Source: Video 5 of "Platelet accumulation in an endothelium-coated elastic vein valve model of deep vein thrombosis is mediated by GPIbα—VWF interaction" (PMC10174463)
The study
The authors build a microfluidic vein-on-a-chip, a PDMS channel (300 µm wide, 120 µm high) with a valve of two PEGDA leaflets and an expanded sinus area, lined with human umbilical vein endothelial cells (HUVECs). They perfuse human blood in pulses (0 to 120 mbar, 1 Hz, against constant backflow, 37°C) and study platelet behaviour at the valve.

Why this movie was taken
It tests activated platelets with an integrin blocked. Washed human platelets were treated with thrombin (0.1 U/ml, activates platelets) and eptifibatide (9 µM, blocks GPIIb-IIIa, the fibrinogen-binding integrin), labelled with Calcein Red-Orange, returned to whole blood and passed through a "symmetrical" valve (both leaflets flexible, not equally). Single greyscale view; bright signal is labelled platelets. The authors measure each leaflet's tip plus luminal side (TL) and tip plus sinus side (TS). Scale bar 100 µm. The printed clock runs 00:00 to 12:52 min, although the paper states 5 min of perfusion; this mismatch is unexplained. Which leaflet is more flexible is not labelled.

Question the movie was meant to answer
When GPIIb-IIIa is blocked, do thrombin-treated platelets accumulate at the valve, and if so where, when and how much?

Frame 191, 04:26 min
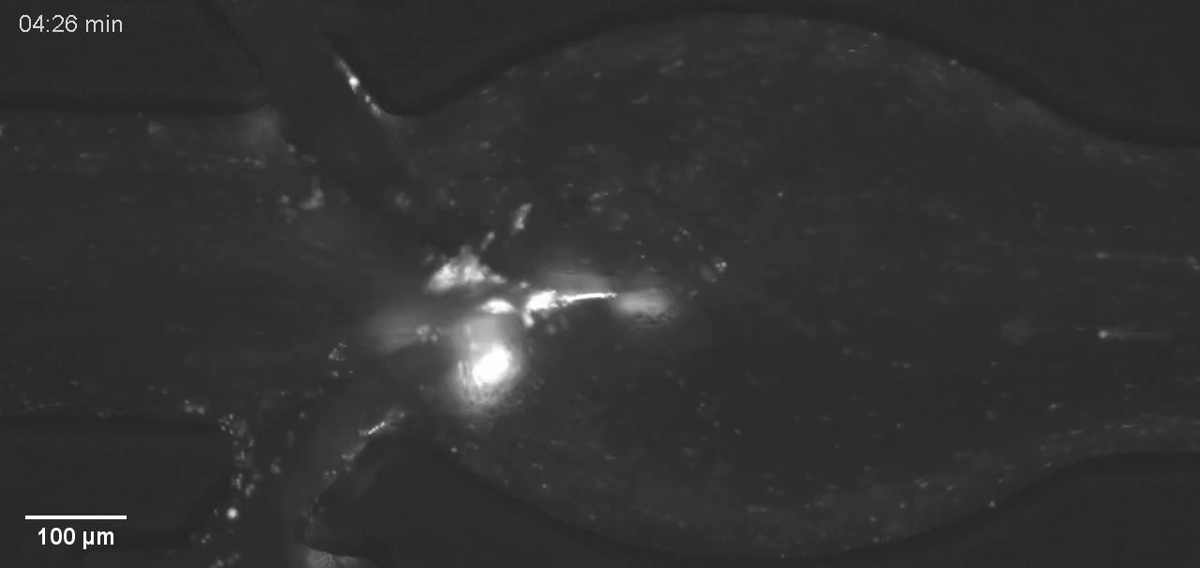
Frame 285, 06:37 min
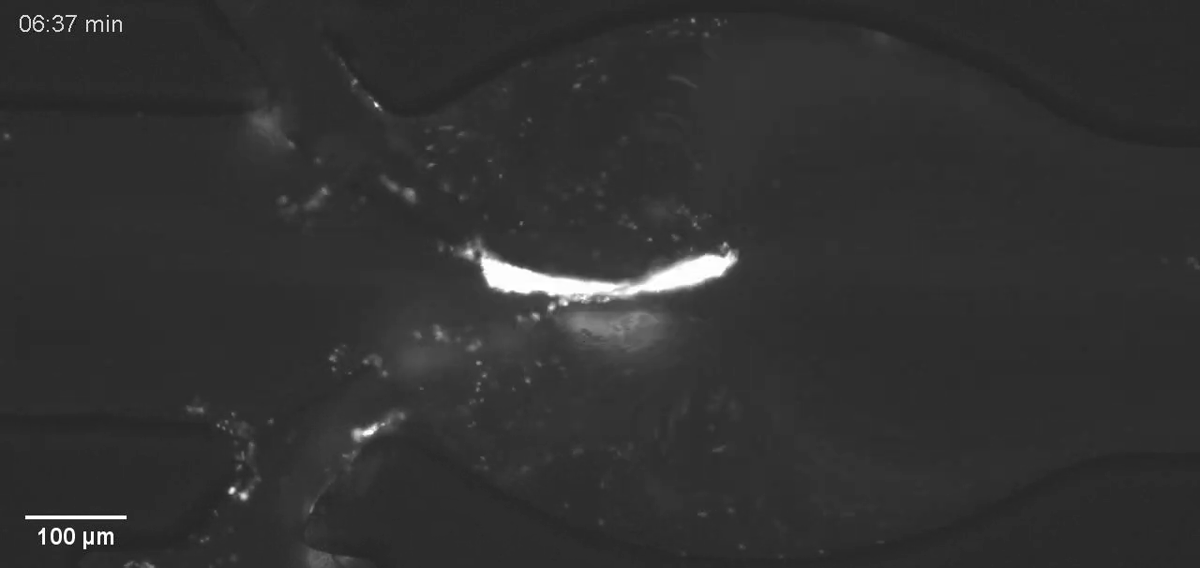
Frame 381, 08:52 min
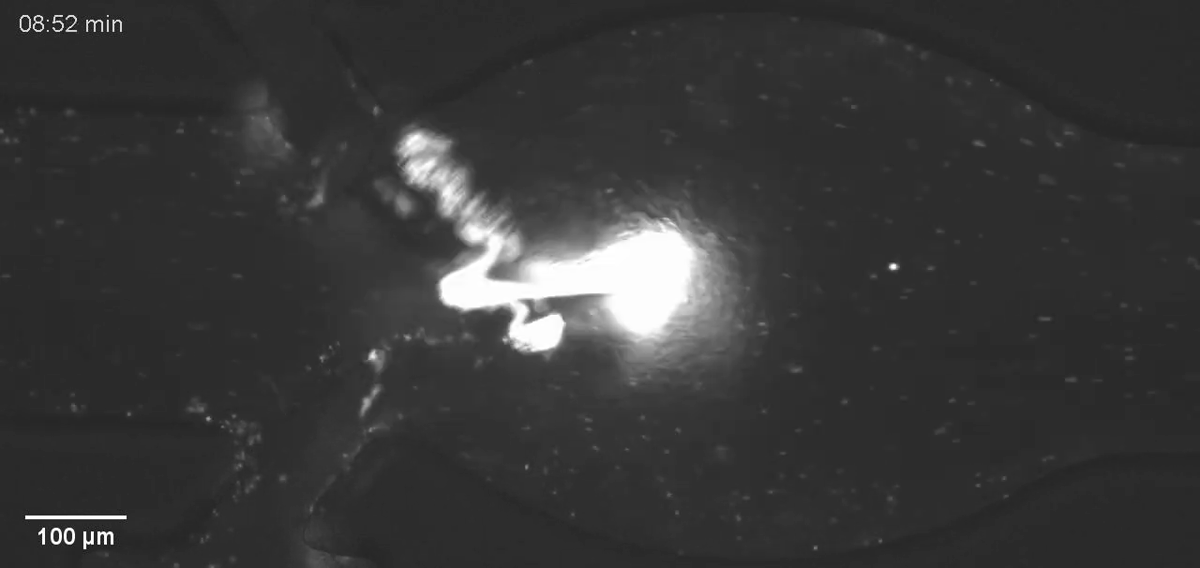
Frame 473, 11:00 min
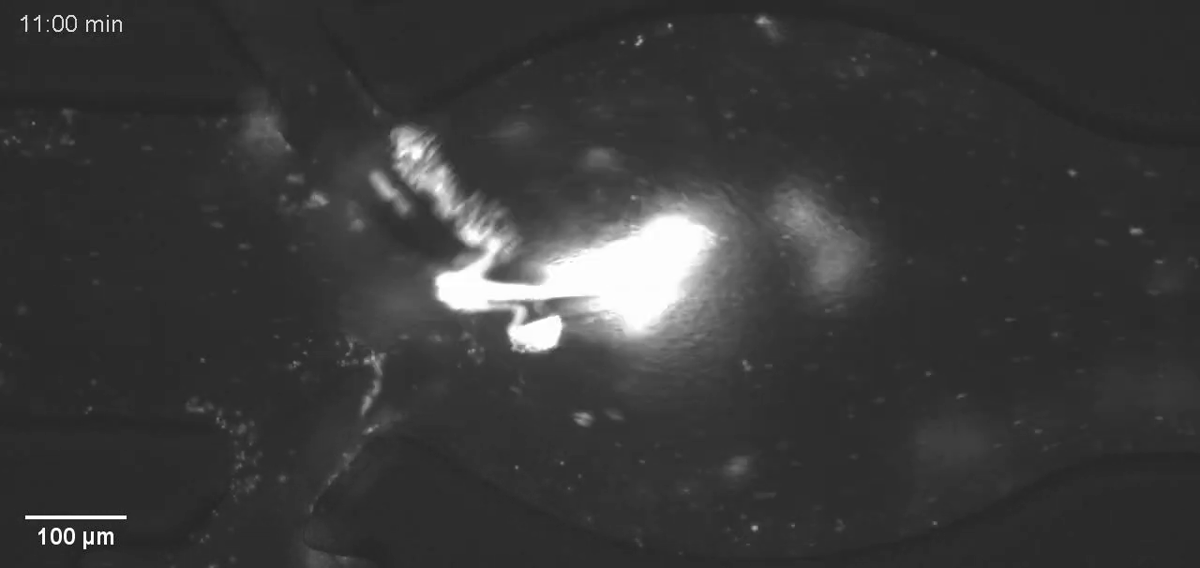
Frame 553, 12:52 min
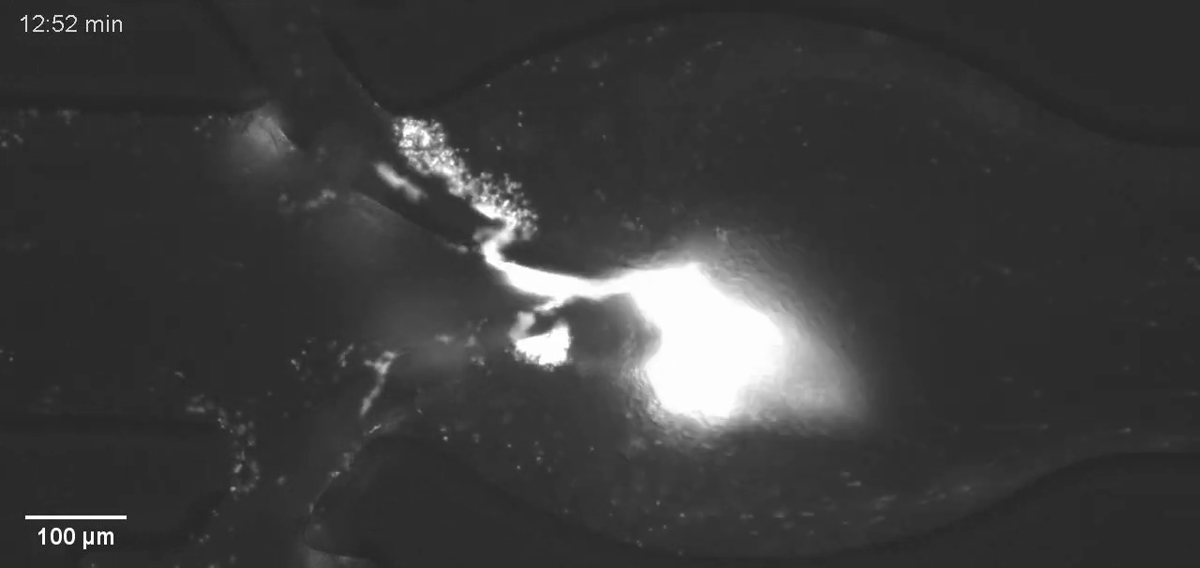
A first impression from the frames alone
The platelet bridge may act as a tether that restrains the lower leaflet. Seen: from 08:12 a thin strand joins the upper deposit to a compact lower clump, and both persist to the end. In the contact sheets the lower clump hardly changes place between slow flow (363, 395, 426) and fast flow (379, 411, 458), by roughly 10 to 20 µm. In the earlier block (149 to 198) the lower leaflet's dense mass swung about 60 µm. Inference: platelets may have mechanically coupled the leaflets, like an acquired fusion, limiting opening. Different positions along the leaflet could also explain the smaller motion, and the clump may not sit on the lower leaflet.

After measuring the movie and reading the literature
Platelet bridge does not visibly restrain the leaflet
A strand of platelets does join deposits at the two leaflets of a model vein valve, but two specks followed on the lower leaflet swing only about 5-15% less after it appears, so the apparent four-fold restraint came from comparing a blurred deposit with a sharp one; the leaflet's far tip could not be tested.

The decisive tests, brightfield tracking of the leaflet tip and cutting the strand, cannot be run on this movie. What can be tested is whether the same places on the lower leaflet move less once the strand is present.

In this one valve, a thin strand links the upper deposit to a compact clump by the lower leaflet. It is absent through frame 352, present at 353 and lasts to the end. It appears at a join between recording blocks, so its formation was not filmed.

The first reader saw the clump shift only 10-20 µm per pulse, while an earlier mass had swung about 60 µm. Both numbers are correct: about 16 px and 60 px, at about 1 µm per pixel. But the objects differ. The edge of the mass is about three times blurrier than that of the clump, so they are probably at different depths.

Two sharp specks on the lower leaflet can be followed across the join. One, about 63 µm upstream of the clump, moved 11.0 and 13.3 px in two blocks before the bridge and 12.7, 12.0 and 11.7 px in three blocks after. All 12 of 12 later pulses lie within the earlier overall range. The other moved 7.4 px before and 6.8 then 6.3 px after; its last block was unreliable. Wall specks moved about 1 px or less. Blurred deposits still swung roughly 65 px after bridging, as before, by a rougher measure.

Some results count the other way. Compared with the block just before the bridge, both specks fell, by 5-8% at once and up to 15% later. A third, noisier speck did not fall (2.3 px before, 2.5-3.6 after). One pair of specks, perhaps not the same speck, fell from 6.4 to 2.0 px; its neighbour did not fall (8.5 and 8.7). The small fall could reflect the strand, the growing clot, pump drift or focus. The first speck had changed by a similar amount with no bridge. None of this approaches the four-fold loss suggested.

Thrombin alone (Video4) provides one independent example: with no strand in view, a sharp clump beside the lower leaflet moves only about 4 px per pulse, while the bright mass moves about 10 px. Small motion of a sharp deposit therefore needs no tether. That depth explains it is inference, since there is no z-stack.

The clump is not rigidly fixed to the wall, as it moves in phase with the valve. Restraint confined to the hidden tip remains possible.

The source paper measures deposit area, not leaflet excursion. The predecessor chip reports tip aggregates that grow and detach. The strand is real; strong restraint of the lower leaflet is not supported.

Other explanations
(1) The strand strongly restrains the whole lower leaflet, about 3%: predicts a large step at frame 353 for matched spots; steps were 13.3 to 12.7 and 7.4 to 6.8 px. The ambiguous pair (6.4 to 2.0) is the only measurement pointing this way. (2) Slight restraint or loading by the strand or growing clot, about 15-20% as an added small effect: spots A and B fall 5-8% at once, A reaching 12% and B 15% later. But A had earlier changed by 2.3 px (11.0 to 13.3) with no bridge, and its open position was already shifting (y 347.7 to 345.0), so pump, focus or deposit drift explain it equally. (3) Clump fixed rigidly to floor or roof, about 3%: it moves about 16 px in phase with the valve, wall spots 1 px or less. (4) Tracking artefact: SD is 0.1-0.6 px for spots A and B in the blocks relied on, so a four-fold loss would be seen; an earlier tracker jumped spots and was corrected.

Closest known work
PMC7497694 (opened, passages) is nearest outside the source paper: predecessor chip with PEGDA leaflets; platelet aggregates form at the tips, grow and detach; softer valves open wider. Same device class; no strand restraining a leaflet in the passages read. PMC10174463 (opened): source paper, same movie; caps and sinus deposits, no coupling. PMC11797557 (opened, passages): VWF-platelet strings and tangles under reversing flow; a possible strand material, no valve leaflets. PMC6398833 (abstract opening only): modelled stiffening of a venous valve reduces its opening. PMC10590104 (abstract opening only): thrombus impairs prosthetic aortic leaflet mobility. Left as new: nothing established; only the description of one strand in one movie.

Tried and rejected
Row template matching failed in the closed phase (scores 0.3-0.5; the row bends, glare intrudes). A brightness-peak tracker for the blurred patch was captured by the upper deposit, replaced by windowed centroids, approximate. A wide-window tracker gave 8.2 px in block 303-350 because it switched spots, corrected in checks. The upper-leaflet end point was dropped: deposit shape dominates it. My first version claimed a smooth base-to-tip gradient in excursion; more spots contradict it, so it is withdrawn. Video4's T-shaped clump changes shape (score about 0.55), so its roughly 18 px is weak; the round clump (0.95 or more) is reliable.

